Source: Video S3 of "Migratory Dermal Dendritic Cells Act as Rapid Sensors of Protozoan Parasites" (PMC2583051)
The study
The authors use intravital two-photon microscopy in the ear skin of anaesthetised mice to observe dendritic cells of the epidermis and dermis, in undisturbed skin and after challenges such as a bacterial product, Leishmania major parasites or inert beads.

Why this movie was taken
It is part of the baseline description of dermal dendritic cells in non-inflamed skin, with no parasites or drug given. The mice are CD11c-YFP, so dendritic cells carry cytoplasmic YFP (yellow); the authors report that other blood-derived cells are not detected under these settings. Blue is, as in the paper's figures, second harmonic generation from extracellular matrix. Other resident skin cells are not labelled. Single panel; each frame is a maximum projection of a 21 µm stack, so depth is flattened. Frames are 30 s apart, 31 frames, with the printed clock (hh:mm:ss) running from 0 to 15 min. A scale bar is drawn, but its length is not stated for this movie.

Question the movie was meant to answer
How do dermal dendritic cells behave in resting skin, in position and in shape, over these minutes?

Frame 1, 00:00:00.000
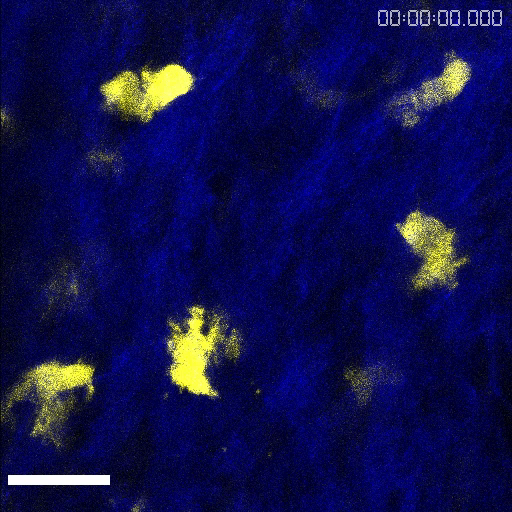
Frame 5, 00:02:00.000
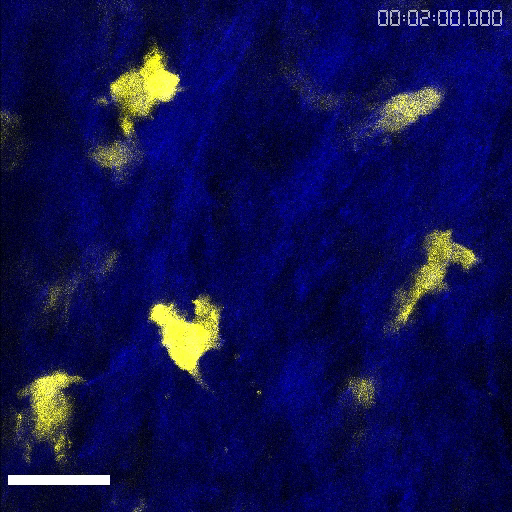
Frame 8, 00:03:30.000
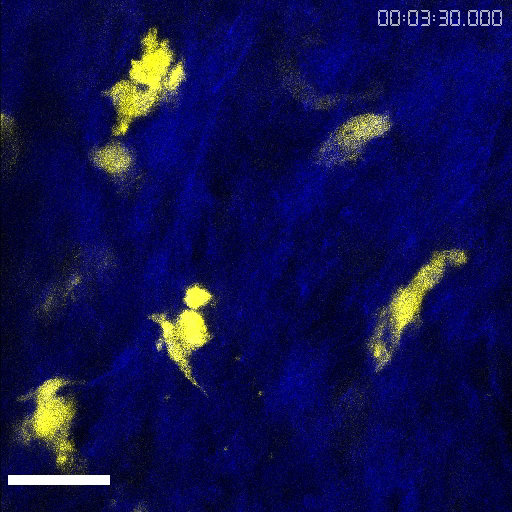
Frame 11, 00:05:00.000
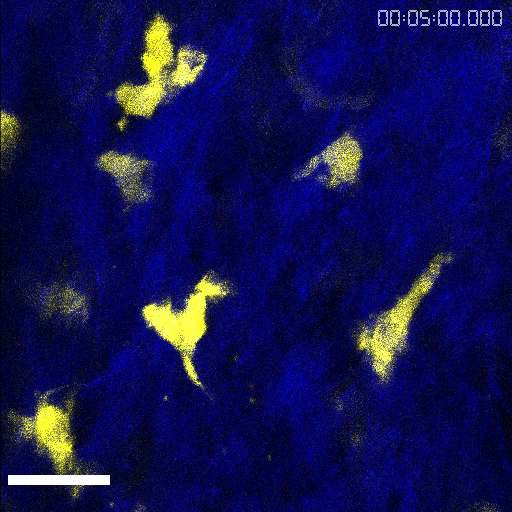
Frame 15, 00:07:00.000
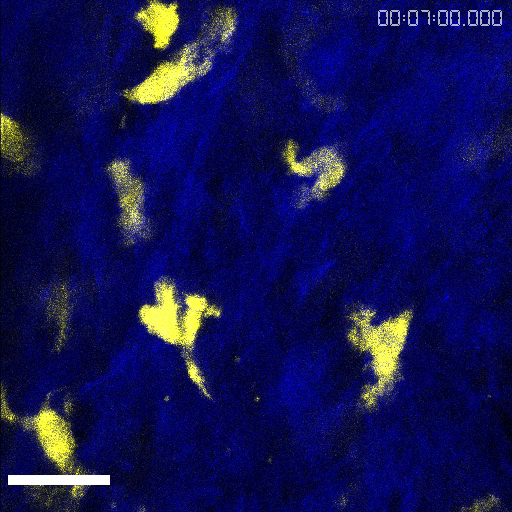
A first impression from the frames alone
A dim cell appears to travel a large part of the way round an unseen rounded structure. The cell first lies as a crescent along the lower side of an apparently round outline, occupies its flank at about 7 to 10 min, and by 12 to 15 min lies along the top. The notes describe sliding along a curve, but the frames suggest around half a circuit with curvature kept throughout. This is probably motion over the wall of a follicle, gland or vessel, so it could be a patrol mode different from the branching crawl of its neighbours. The structure itself is unlabelled.

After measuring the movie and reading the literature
A skin dendritic cell follows a tight curve
In resting mouse skin, one faint dendritic cell stayed bent like a crescent for 15 minutes and crept along its own curve about a third of the way round a spot with strong collagen signal, but whether that spot guided it was not tested.

One thing cannot be settled: what, if anything, lies inside the curve and whether it steers the cell. Depth is flattened and vessels are unlabelled. The one available test of a general rule, collagen signal inside neighbours' arcs, came out against it: 1 of 4.

What is seen concerns one cell in one movie. Its crescent is present in all 31 frames. One circle of radius 11.7 µm fits its positions to about 2 µm, and centres in frames 9-27 scatter by under 2 µm, although late arcs are tighter. The body moves about a third of a circuit, the rear edge nearly half. The rear retracts steadily at 2.6 µm/min; the front waits about five minutes, then runs ahead. Drift is small.

The bend is held. Its sign is constant in 31 of 31 frames, against longest runs of 13, 10 and 11 in three tracked neighbours. Those neighbours are branched or compact, so the contrast is partly one of shape, and they do reach the same radius for a while. A separate patrol mode is therefore not supported.

Two dim cells swapping depth is unlikely but not excluded. The rear edge is continuous, the neck persists and the halves trade off (r -0.89), yet total signal varies between 315 and 515 units.

A follicle or gland is unlikely. Follicles in S6 and S7 are black in second harmonic (S6 measured). Here the core is bright, 121 against 84 in the cell's ring, before the cell arrives and after it leaves. That contrast is only at the 95th-99th percentile of random discs, and in some sectors the outside is no brighter than the ring. A cell threading a curved gap beside a collagen-rich knot is the leading reading at 45%; an ordinary crescent-shaped crawler is close behind at 33%.

No circuit appears in 0 of 5 other movies opened, three of them single-cell crops. Two cells in S6 show part of the behaviour by eye.

Fig 3A prints the field but leaves this cell unnumbered and untracked. Figs 2, 4, 7 and S1, S2, S5 do not analyse path curvature. The nearest opened paper is the source itself; migration along collagen is known for T cells in ear dermis (PMC7393769). What is left as new is a single measured example.

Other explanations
1) Ordinary crawling by a cell that is by chance, or intrinsically, crescent-shaped, with nothing to go round: 33%. FOR: neighbours transiently reach R 43-55 px; 3 of 4 of their arcs have no bright core. AGAINST: no neighbour holds one bend sign beyond 13 frames, against 31, though a rigid crescent could.
2) Small vessel, lymphatic or nerve: 12%. FOR: 23 µm midline diameter fits. AGAINST: no dark lumen, but projection can hide one.
3) Hair follicle or gland: 3%. S6 follicle is black (inner 2.5, annulus 38), S7 ones likewise by eye; here the darkest 5% of the disc is about 80, near the field median 82.
4) Two dim cells exchanging in depth: 6%. FOR: two bright stations, thin neck, total signal dipping to 323 at frame 12 and varying 315-515. AGAINST: continuous rear edge, persistent neck, r -0.89.
5) Drift or splice: under 1%.

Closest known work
Nearest opened: PMC2583051 (source; passages read): same film and DDC crawling at rest. New here: one unnumbered cell's held bend, measured curved path and the bright SHG inside it.
PMC7393769 (passages read): Th1 cells migrate along SHG/collagen fibres in inflamed ear dermis. Same: tissue and matrix guidance. Differs: cell type, inflammation, fibres rather than a knot.
PMC10499897 (passages read): immune-like cells sense membrane curvature to get round obstacles. Same: steering round an obstacle. Differs: not dermal DC in skin; evasion, not hugging.
PMC3581585 (passages read): DDC patrol ear interstitium and enter lymphatics; no circling in passages read.
PMC4961461 (abstract opening only, not opened): perivascular macrophages reaching across endothelium.

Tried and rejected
Follicle or gland: rejected with the S6 follicle as positive control. Two-cell swap: disfavoured, not excluded. Separate patrol mode: not supported (n = 1; neighbours reach the same radius; only 1 of 4 of their arcs has a bright core, the others at the 6th, 41st and 44th percentile). Whole-mask circle fits on neighbours are poor for compact or branched shapes, and the 'left dim' seed switched cells and was discarded; the signed-bend test replaced them. Arc speed cannot be compared exactly with the paper's centroid speeds because the frame edge cuts the arc.

